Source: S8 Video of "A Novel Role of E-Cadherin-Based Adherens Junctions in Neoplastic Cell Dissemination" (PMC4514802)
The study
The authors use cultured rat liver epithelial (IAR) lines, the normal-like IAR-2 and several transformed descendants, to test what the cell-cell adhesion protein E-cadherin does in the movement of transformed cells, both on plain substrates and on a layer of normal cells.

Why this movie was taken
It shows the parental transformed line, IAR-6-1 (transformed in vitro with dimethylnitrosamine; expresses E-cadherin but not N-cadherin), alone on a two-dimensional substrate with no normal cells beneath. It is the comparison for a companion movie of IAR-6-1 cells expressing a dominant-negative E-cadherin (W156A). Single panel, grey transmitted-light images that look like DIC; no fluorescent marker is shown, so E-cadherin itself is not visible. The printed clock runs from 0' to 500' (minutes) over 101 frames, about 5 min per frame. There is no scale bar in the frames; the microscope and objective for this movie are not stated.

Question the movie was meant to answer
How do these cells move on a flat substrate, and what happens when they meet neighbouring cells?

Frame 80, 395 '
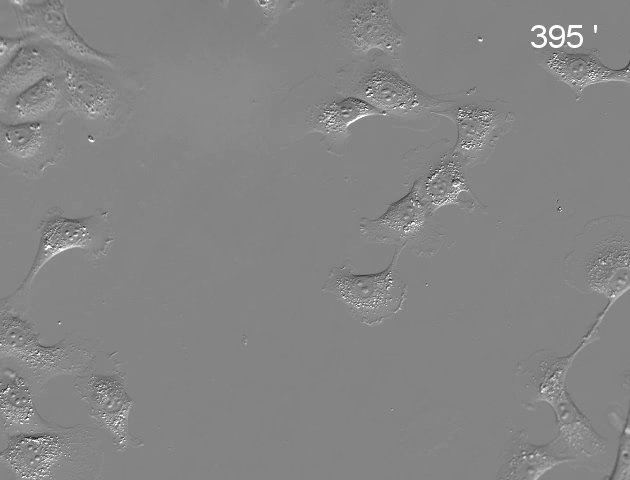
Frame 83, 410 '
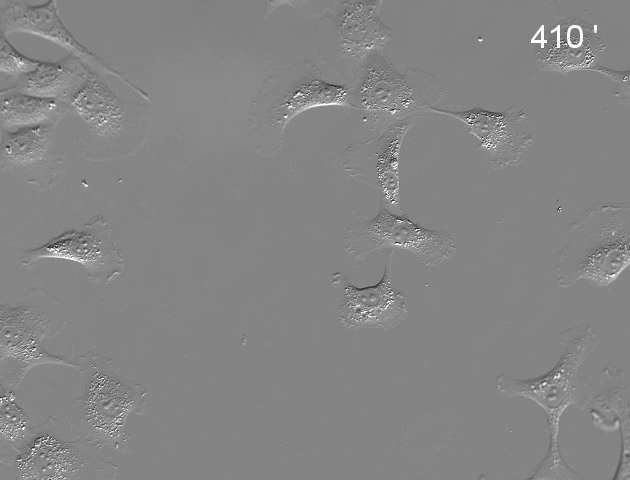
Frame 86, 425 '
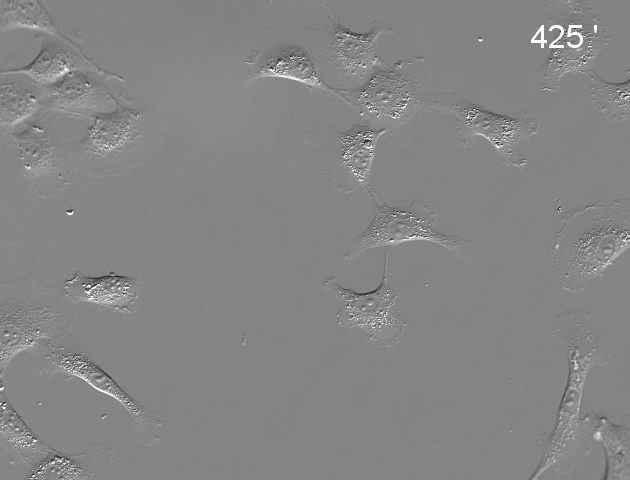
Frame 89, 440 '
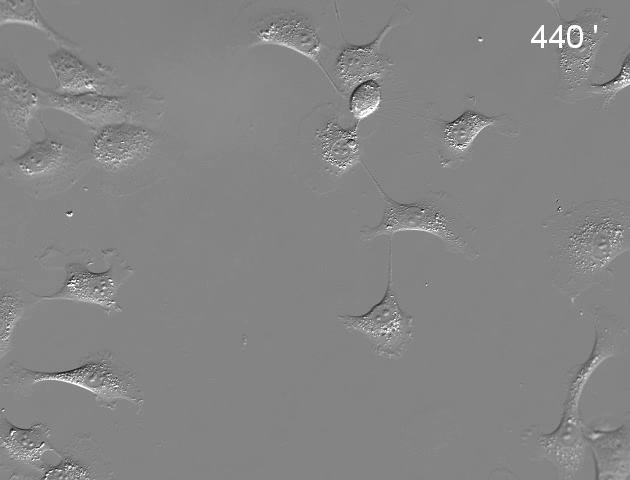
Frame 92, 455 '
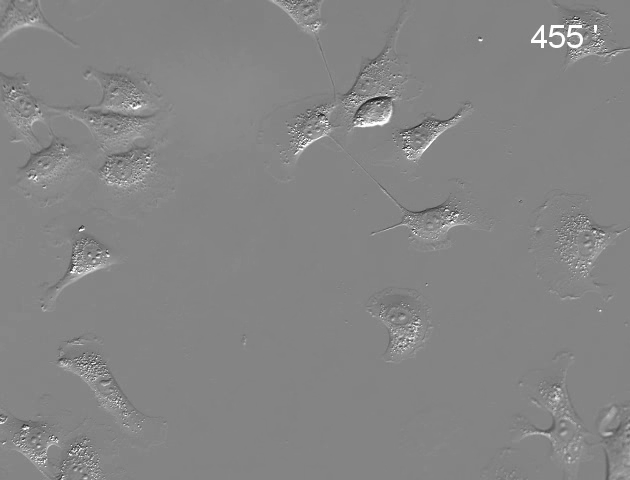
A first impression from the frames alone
Cell pulled from two opposite sides protrudes and elongates across the line of pull. Seen: from about 400' to 440' the middle cell hangs between two thin tethers, spreads lamellae to both flanks and becomes long at right angles to the tether line, instead of stretching along it as the vacuole-bearing cell does at 410'. Once the lower tether is lost (450'), it spreads on that side too. Established: in some embryonic cells, pulling on cadherin favours protrusion on the side opposite the pull. Inference: two opposing pulls may block both tethered poles and leave only the flanks free, so tether direction would set protrusion geometry even in transformed cells. Free substrate at the flanks is a simpler alternative.

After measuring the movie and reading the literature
Tethered cell spreads sideways, but no rule follows
One tumour-like liver cell held by threads from two neighbours spread sideways for roughly 40 minutes, but earlier it had stretched along the line between its neighbours, two other linked cells also lay along the line, and two cells with disabled E-cadherin took the same sideways shape on a single thread.

The decisive tests, controlled pulls and a marker of force or E-cadherin, cannot be made on this movie, and no blind census was done. The comparisons that could be made went against the proposed rule.

The event itself is real, in one cell. At about 400-440' an IAR-6-1 cell, linked above to a vacuole-bearing cell and below to another, lies across the line of its links: 77-88° in frames 82-86, then 52-75° in frames 87-90, aspect ratio up to 3. The lower tether lengthens from about 25 to 70 px. Drift is below one pixel.

The description needs trimming. Two-sided spreading is brief: the left flank shrinks from 43 px (frame 84) to 7 px (frame 90) and the cell leaves to the right. The poles are not blocked: a broad lamella opens beside the upper tether from frame 85 while both tethers hold. The flank lamellae precede the thin upper tether.

Across four measured two-sided episodes (three cells, picked by eye), only this one lies across. The same cell lay along the line at frames 68-72 (1-16°), as did the vacuole-bearing cell offered as a contrast, which is itself linked at both ends (4°), and the middle cell of the left chain (7°).

In the W156A movie, two cells take the transverse shape on one thread: a daughter on its division bridge (86° and 82°) and a cell on a substrate-anchored fibre (71°). So two pulls are not needed for that shape. These single-thread cells weaken, but do not exclude, a cadherin role in the index cell.

One feature looked promising. When the lower tether fails at about 450', both freed ends form a lamella within one or two frames. I tested this on other losses. In three of three clear cases, one in S8 and two in S9, the freed root stayed concave for at least two frames; in the S9 daughter the opposite edge spread instead. A fourth was ambiguous. A general release effect is therefore not supported.

The best account, inferred, is free-edge protrusion by a cell departing sideways and drawing out old contacts. Tension and cause are untested. The source paper uses the movie for transient contacts and collective migration; its stills skip this interval, and S2 Fig shows only static junctions. The nearest paper, PMC2779654, already reports that these transformed cells in contact extend lamellipodia at free edges and often break contacts. Only a description of one doubly tethered cell is left as new.

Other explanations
1. Local mechanical block at tether roots (about 15%, cause untested). For: concave arcs at roots, and a lamella after loss at 2 of 2 ends of the f91 event. Against: lamella beside the still-intact upper tether f85-90; 0 of 3 other clear losses reopened at the root: S8 vacuole cell f71-72 stays concave to f73, S9 bridge f52-53 stays concave to f56 while the opposite edge spreads, S9 fibre f83-84 stays concave. Middle cell's own upper tether, f94-95: ambiguous, its upper lobe had begun at f94.
2. E-cadherin-specific pull from two sides sets a transverse axis (about 4%). For: 63-88° over f80-87. Against: 3 of 4 episodes along the line, and lamellae predating the tethers. W156A cells weaken it but have single threads.
3. Chance orientation of one migrating cell (about 6%): n = 1; 1 of 4 episodes across is no excess, though four cannot exclude a bias.

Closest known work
Nearest: PMC2779654 (passages opened), same IAR-6-1 line: 'transformed cells in contact extended lamellipodia at free edges'; contacts unstable and often broken; no contact paralysis. Left as new: only a description of one doubly tethered cell and its axis.
PMC11360141 (passages opened): describes and models cohesotaxis (Weber et al. 2012, not opened), protrusion away from cadherin contact in Xenopus mesendoderm; also mentions plithotaxis, orientation along maximal stress. Differs: one-sided pull, embryonic cells.
PMC2913244 (passages opened): neural crest; N-cadherin contact lowers Rac1 there and raises it at free edges.
PMC4552721 (passages opened): E-cadherin suppresses this repolarisation in neural crest, so E-cadherin need not act as claimed.
PMC9730121 (abstract only): division bridges are initially under high tension; relevant to the S9 daughter.

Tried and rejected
Prompt reopening of a freed tether root, kept in my first draft as the surviving effect, was tested on other losses and dropped: 2 of 2 ends in the index event, 0 of 3 other clear events, 1 ambiguous (scored by eye). Automatic thresholding merged touching cells, so outlines were hand-traced; comparison shapes were traced from display crops and are approximate. Partner-nucleus lines agreed with anchor lines. Drift and repeated frames rejected. More linked cells are visible at f51-64 but were not measured. No blind census, lamella-area time course or untethered baseline. The search on protrusion across a static stretch gave mainly cyclic-stretch and focal-adhesion work.

